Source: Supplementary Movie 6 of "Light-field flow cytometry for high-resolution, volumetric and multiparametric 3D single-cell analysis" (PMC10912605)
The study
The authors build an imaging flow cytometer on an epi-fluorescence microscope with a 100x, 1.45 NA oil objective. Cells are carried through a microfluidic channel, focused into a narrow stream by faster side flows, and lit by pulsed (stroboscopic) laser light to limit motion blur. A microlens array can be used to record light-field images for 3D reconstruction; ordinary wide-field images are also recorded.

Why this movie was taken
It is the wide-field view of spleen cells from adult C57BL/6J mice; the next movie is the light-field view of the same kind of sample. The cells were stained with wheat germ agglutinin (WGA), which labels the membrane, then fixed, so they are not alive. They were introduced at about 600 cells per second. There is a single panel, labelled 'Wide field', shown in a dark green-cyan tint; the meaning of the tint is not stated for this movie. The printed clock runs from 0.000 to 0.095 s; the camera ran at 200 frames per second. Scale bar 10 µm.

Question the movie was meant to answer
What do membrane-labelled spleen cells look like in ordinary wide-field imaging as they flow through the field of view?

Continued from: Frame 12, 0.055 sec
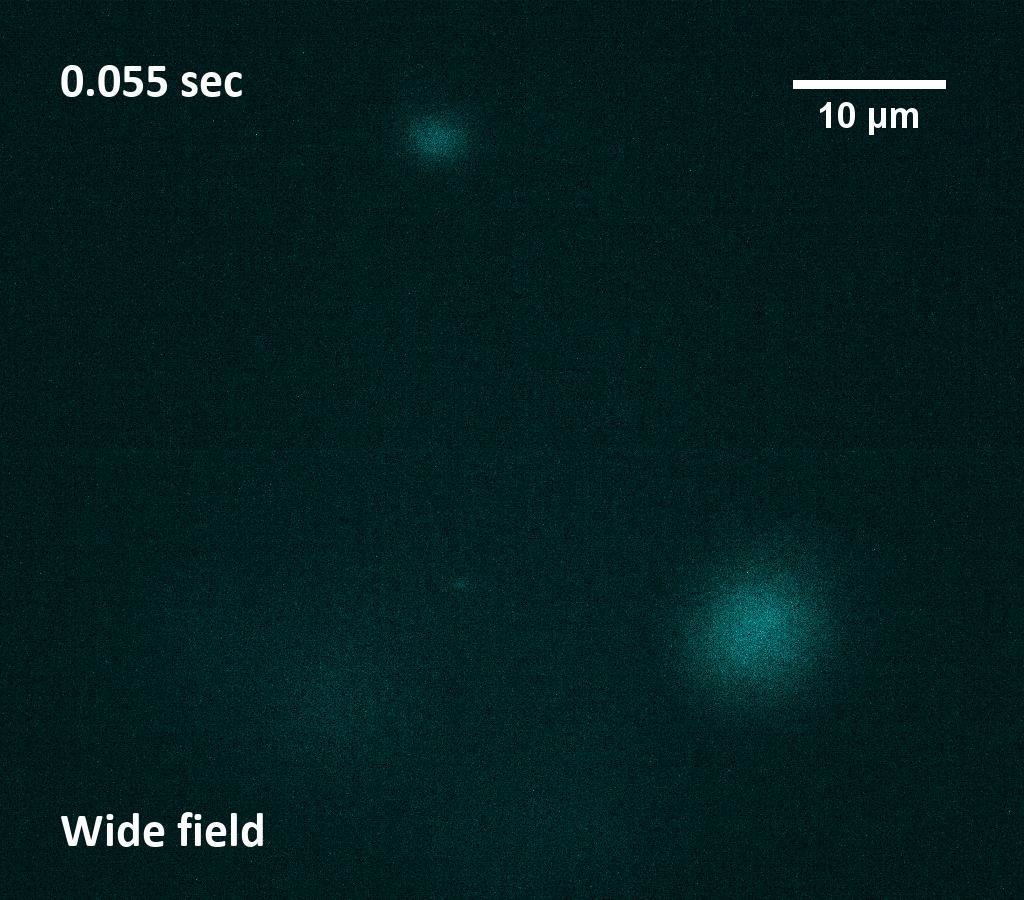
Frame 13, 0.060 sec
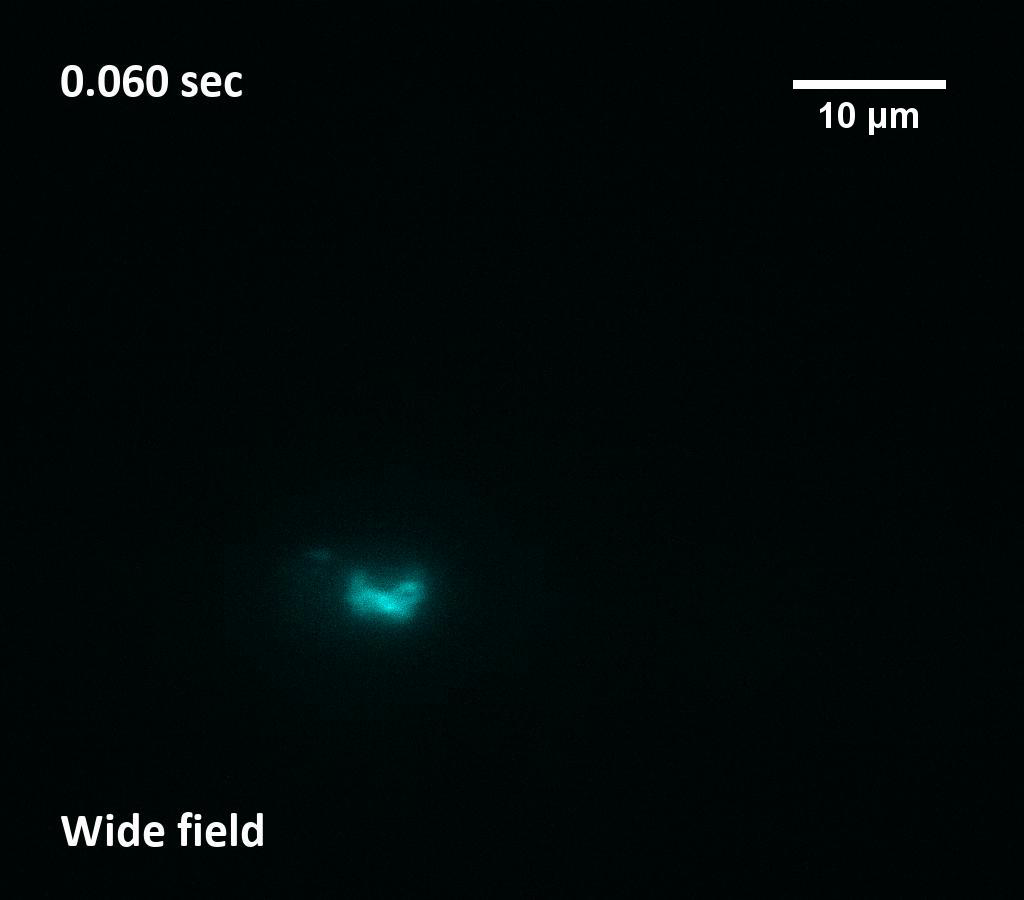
The flow has replaced the blurred bodies with one small, strongly WGA-labelled body close to focus, probably a new arrival. It measures about 5 by 4 µm and is bent into a notched V, with the lectin signal strongest at the bend and along one arm. It is too narrow and angular for an intact round lymphocyte, and no closed rim surrounds it. A folded or cupped red cell seen from the side would fit, as would a crumpled dying cell, a membrane fragment or a platelet clump. Doubled or edge-on membrane would make the bend brightest without needing more glycoprotein there. The V could also be a heavily labelled patch on a larger cell whose remaining surface is too dim to see.

A faint sliver about 2 µm long lies beside it, possibly a shed fragment or platelet; no visible bridge joins them. The very weak surrounding glow is probably defocused light. The darker display could hide dim cells, so the rest of the field may not be empty.

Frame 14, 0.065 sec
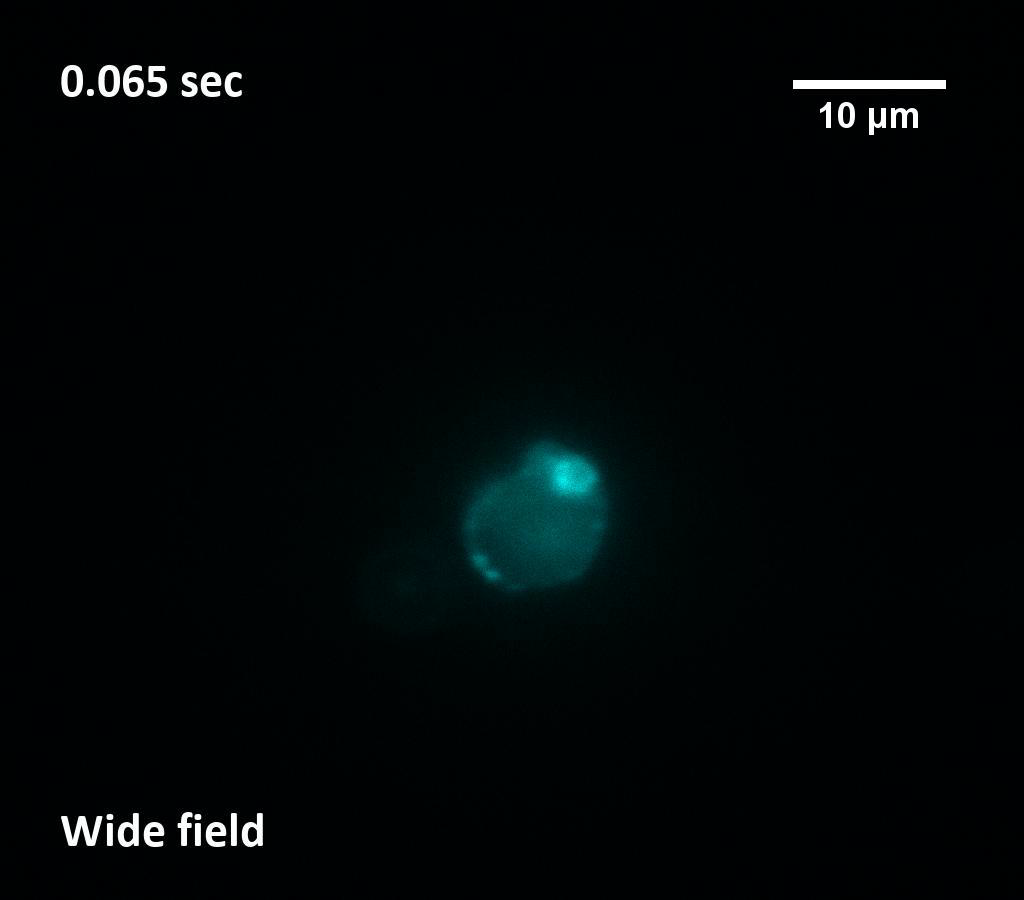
The flow has carried the V-shaped body away and brought in the most completely outlined cell so far, a rounded body about 9 by 8 µm. WGA traces a thin rim around most of it, where plasma membrane lies edge-on near focus. The dim, fairly even fill is probably membrane above and below focus, so it need not mean stained cytoplasm. The cell is large for a resting mouse lymphocyte or red cell; an activated lymphocyte, monocyte or granulocyte would fit, but the lectin cannot decide.

At one pole sits a much brighter body about 3 µm across, beside a dimmer bulge that breaks the outline. These could be an adhering platelet or fragment, or blebs. Because staining preceded fixation, multivalent WGA might also have gathered glycoproteins into a cap, or been internalised. Two submicron-to-micron spots on the opposite rim may be smaller clusters, folds or vesicles.

Near that opposite rim lies a very faint, round disc about 6–7 µm across with a small central spot. It overlaps the former V's position but not its shape, and is too strong for carry-over alone, so it is probably a separate, dim or defocused cell or particle.

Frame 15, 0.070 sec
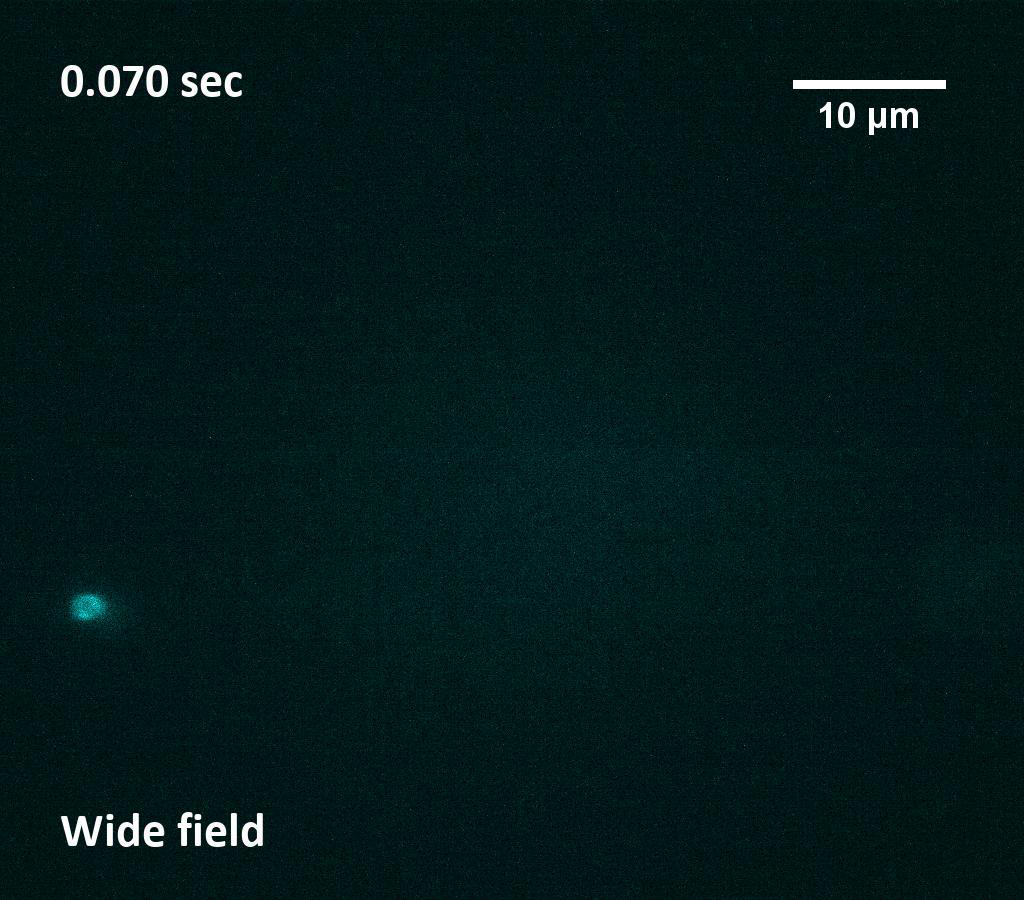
The flow has carried the large, rimmed cell completely out of view and brought in only a small WGA-labelled particle. Even by the shortest route, the departing cell had to travel about 30 µm in 5 ms, which raises the minimum speed from about 3 to roughly 6 mm/s.

The particle measures about 2.3 by 1.8 µm, too small for an intact lymphocyte or a mouse red cell seen face-on. Its signal is slightly weaker at the centre than around the edge, so it may be a membrane-bound platelet, bleb or large vesicle; a lectin clump remains possible, because noise could also create that dim centre. It is probably not the bright body at the previous cell's pole, which was larger and apparently attached. The weak glow on one side could be defocused membrane or a dim attached fragment.

The raised background again suggests display rescaling, so the particle's label strength cannot be compared with the cell's. The very faint haze at the opposite side of the field may be a far-defocused cell, but it is too weak to call.

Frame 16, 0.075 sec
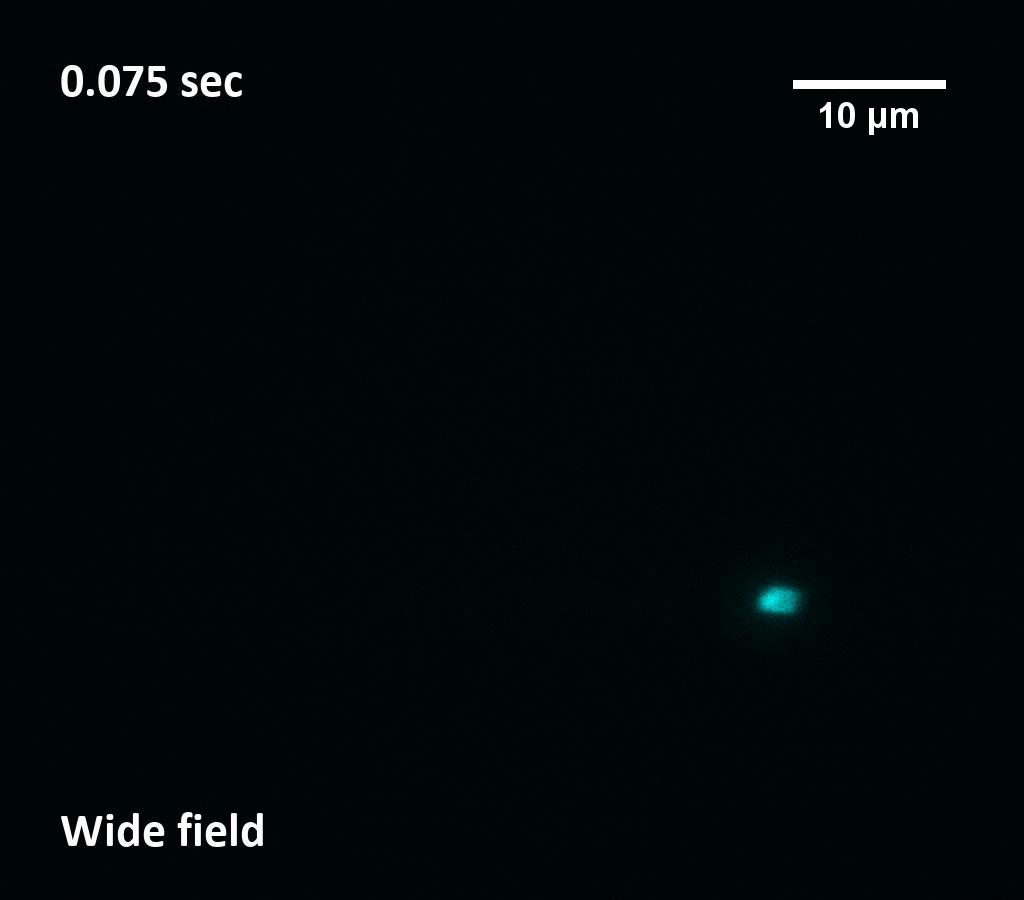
Only one clear object is in view, a small WGA-labelled body about 3 by 2 µm. It lies at nearly the same height across the channel as last frame's particle if flow runs along the field's long axis, so it could be the same particle, carried about 45 µm in 5 ms, or 9 mm/s. That speed is compatible with the 6 mm/s minimum, and at that speed only bodies caught in the first third of the field would appear twice, so the lack of earlier repeats is weak evidence against it. The blunt, elongated shape and filled signal differ from the former dim-centred particle, although rotation or a small focus change could account for that. A new arrival therefore remains possible, and one pair of views cannot decide.

The body is too small for an intact lymphocyte and lacks a dim nuclear region. A platelet, a membrane fragment or a lectin clump would fit. A very weak halo, roughly 7 µm wide, is probably defocused light, but it could be a dim cell carrying this body as a bright patch. The darker display could hide such a cell's outline.

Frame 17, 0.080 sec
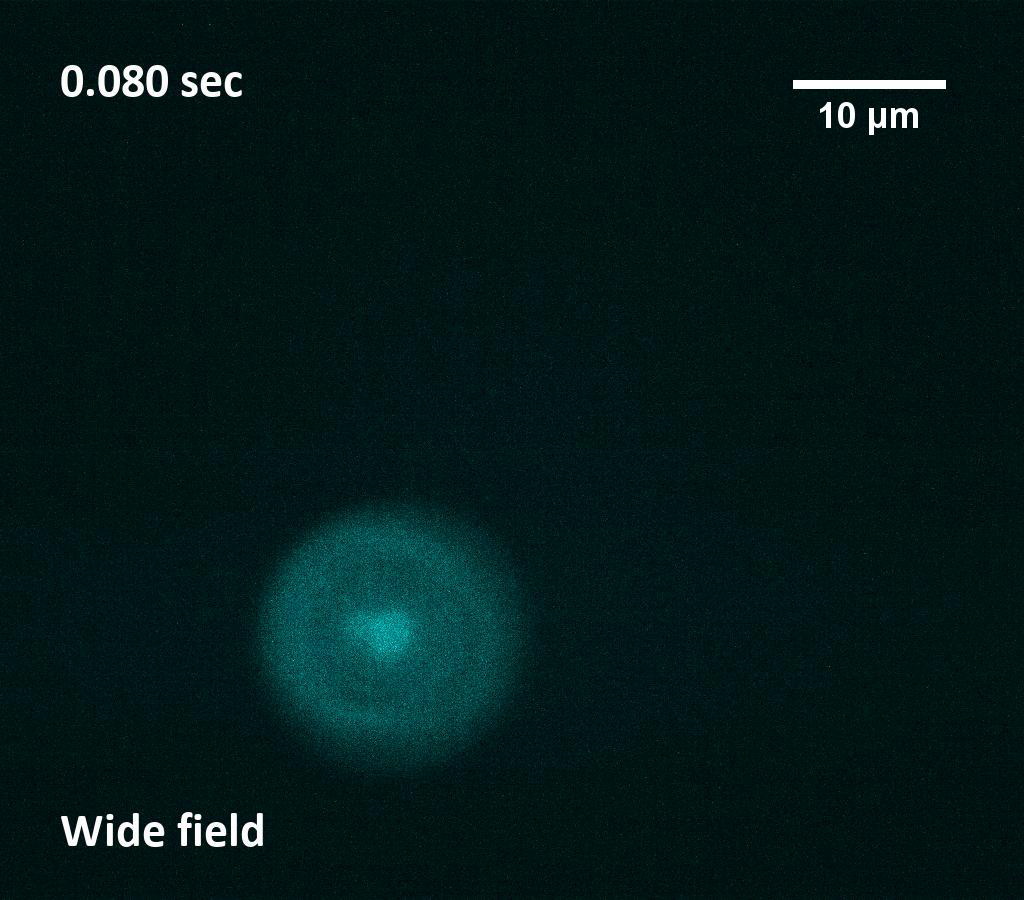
The flow has swept the small body away and brought in a strongly defocused WGA-labelled cell, probably a new arrival. For the small body to have become this disc, it would have had to move only about 25 µm and shift far out of focus within 5 ms, which smooth laminar flow makes unlikely.

The disc is about 17–18 µm across, with a soft edge, faint concentric banding and a bright patch of roughly 4 by 3 µm at its centre. That pattern is typical of a compact source well away from focus, so the cell itself is probably much smaller, perhaps a lymphocyte or red cell. A macrophage or megakaryocyte could be this large, but its membrane should show a clearer outline if near focus, and the central patch should not be read as a stained nucleus.

The resemblance favours defocus for the earlier faint rings with central spots, and again shows that cells travel at different depths.

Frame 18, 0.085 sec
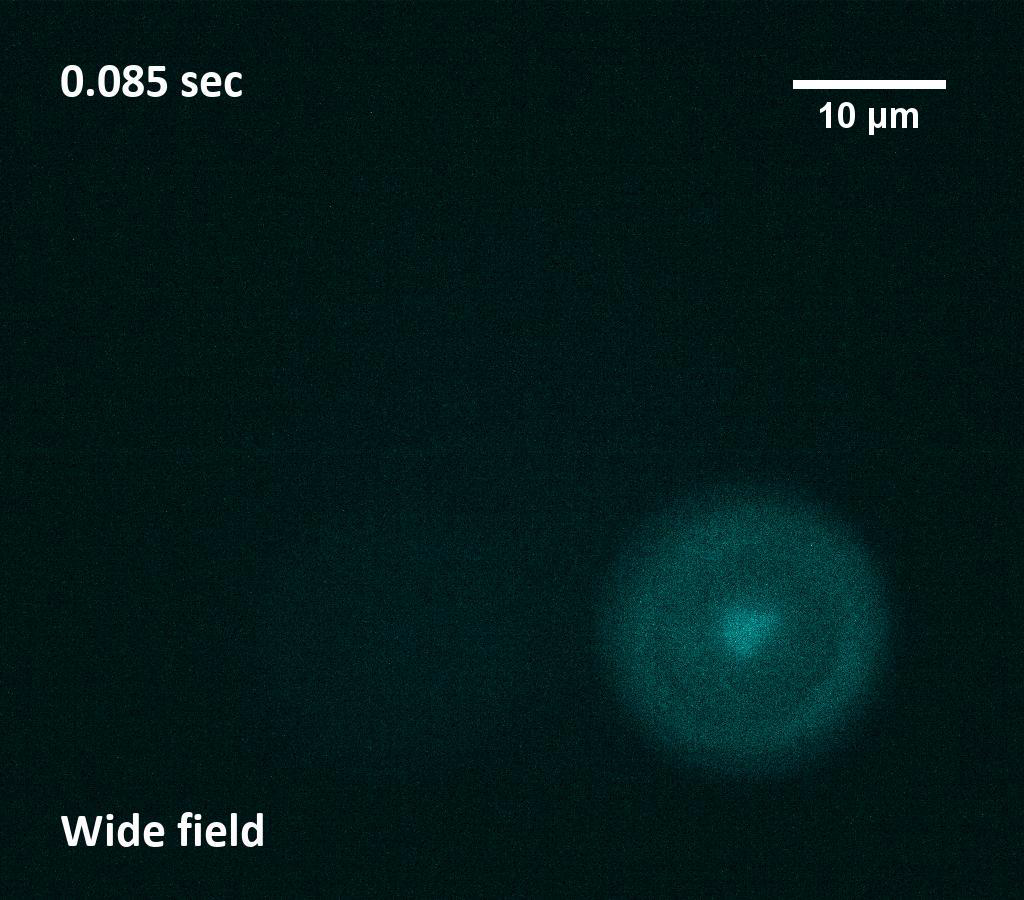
The flow now presents another strongly defocused WGA-labelled cell, about 23 µm along the channel from the last one and at nearly the same lateral position. Its disc is slightly wider, about 19 µm, and again has faint banding and a small central patch. It could be the same cell, moving at about 4.6 mm/s, with rotation turning the patch's tail to the opposite side. The 6 mm/s minimum cannot rule that out, because it came from a cell near focus and laminar flow is slower closer to a wall.

A second cell still seems somewhat more likely: at steady speed the first should have been more than half in view at 0.075 s, when no such disc was visible. Any compact source at similar depth would look alike, so the resemblance probably reflects shared defocus rather than a shared surface pattern or cell type. The weak haze at the previous cell's position is probably image carry-over, not shed membrane.

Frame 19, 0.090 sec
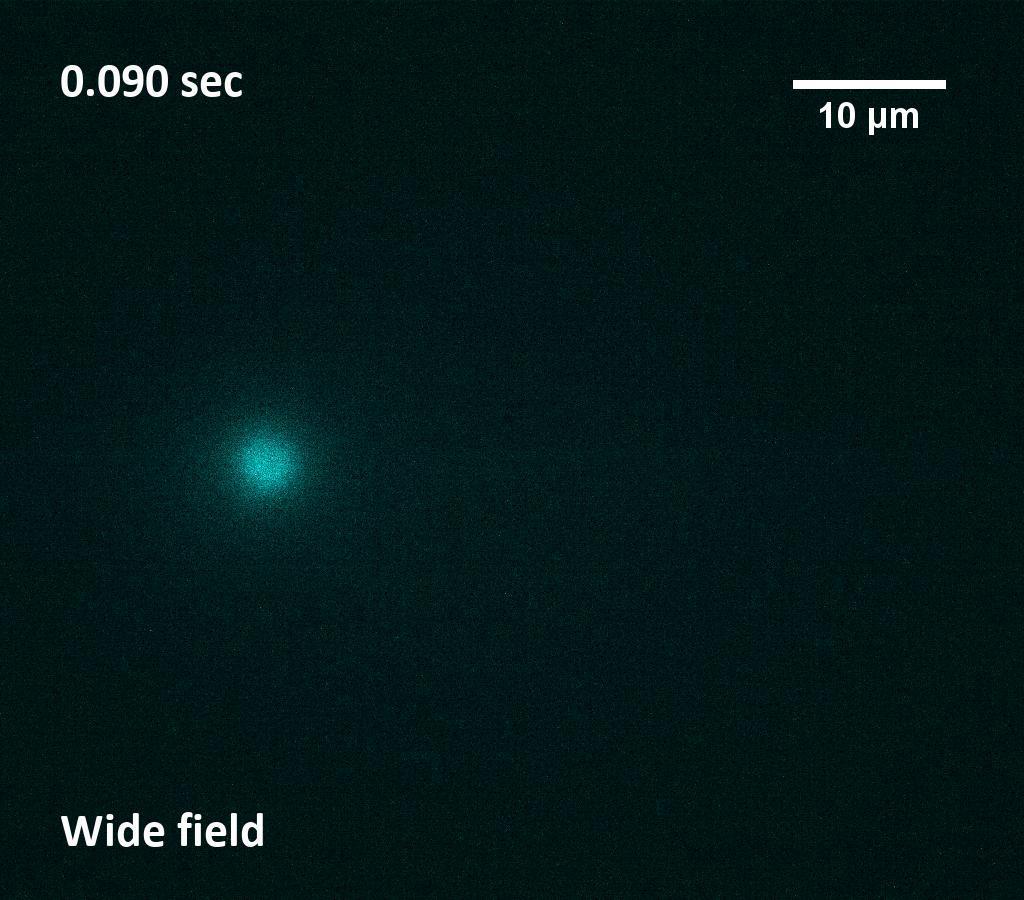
The flow has swept the broad, banded disc away and brought in a single, more compact WGA-labelled body, almost certainly a new arrival. To be the same cell it would have had to move about 31 µm along the channel and 11 µm across it while changing focus markedly, which smooth laminar flow does not allow.

The signal peaks in a round core about 4.5–5 µm across and fades over roughly 10–13 µm, with no rim or dim nuclear region. A small lymphocyte or red cell away from focus would fit, as would a platelet or fragment, since blur enlarges it. Its smooth profile, unlike the banded discs, could reflect less defocus or a position on the other side of focus, rather than a different surface.

If the last two discs had been one cell at steady speed, about 4 µm of it should still be in view downstream. None is visible, which further favours two cells.

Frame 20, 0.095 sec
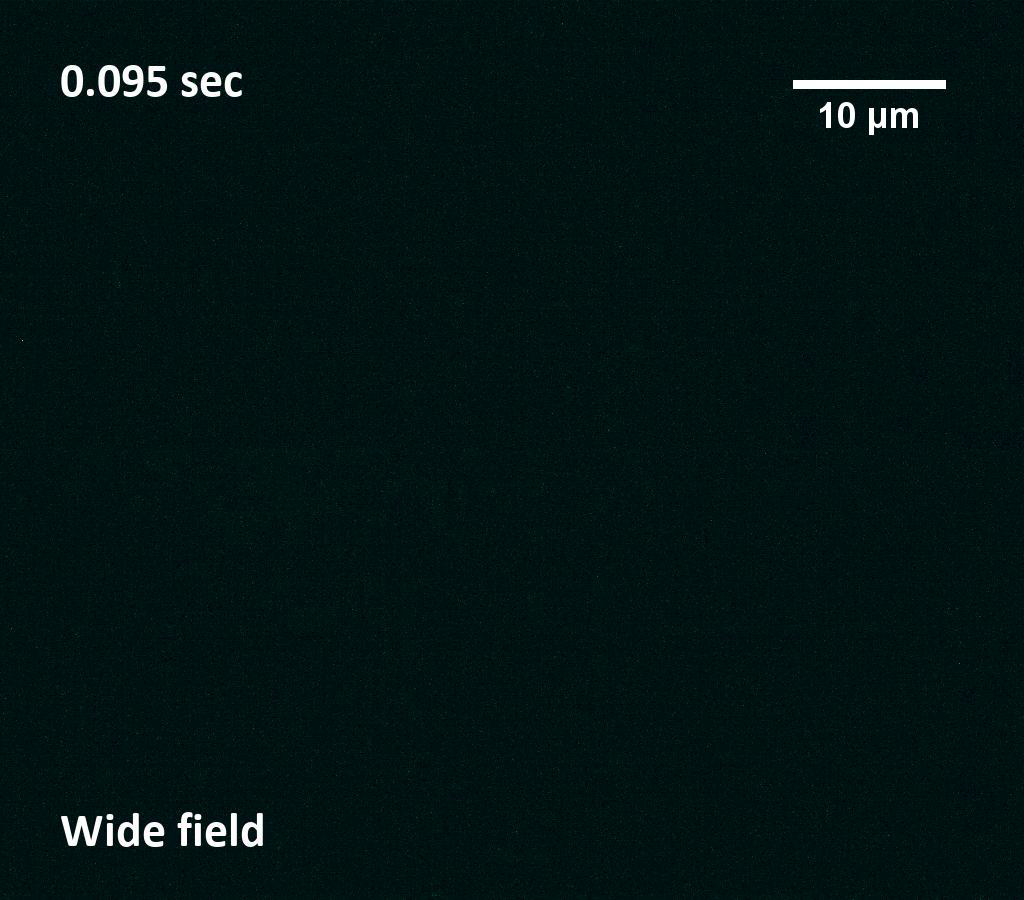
The flow has carried the compact, defocused WGA-labelled body out of view, and no replacement is visible: no rim, bright fragment or broad disc stands out from the faint background. A fixed body cannot lose its lectin-labelled surface in 5 ms, so this is transport. Leaving by the nearer end of the channel view would take roughly 23 µm including its halo, at least 4–5 mm/s, which fits the earlier limits. Very dim or far-defocused cells could still be hidden.

This is the third apparently empty view in twenty. If arrivals are random, that suggests roughly two bodies per view on average; at the nominal 600 per second, each would stay about 3 ms, implying a speed near 20 mm/s. The small sample and the debris make this only a rough guess, but it would explain why no cell was clearly seen twice.

Across the movie, wide-field imaging showed membrane outline mainly in the few cells near focus, while cells at other depths blurred into glows that hid their surfaces.

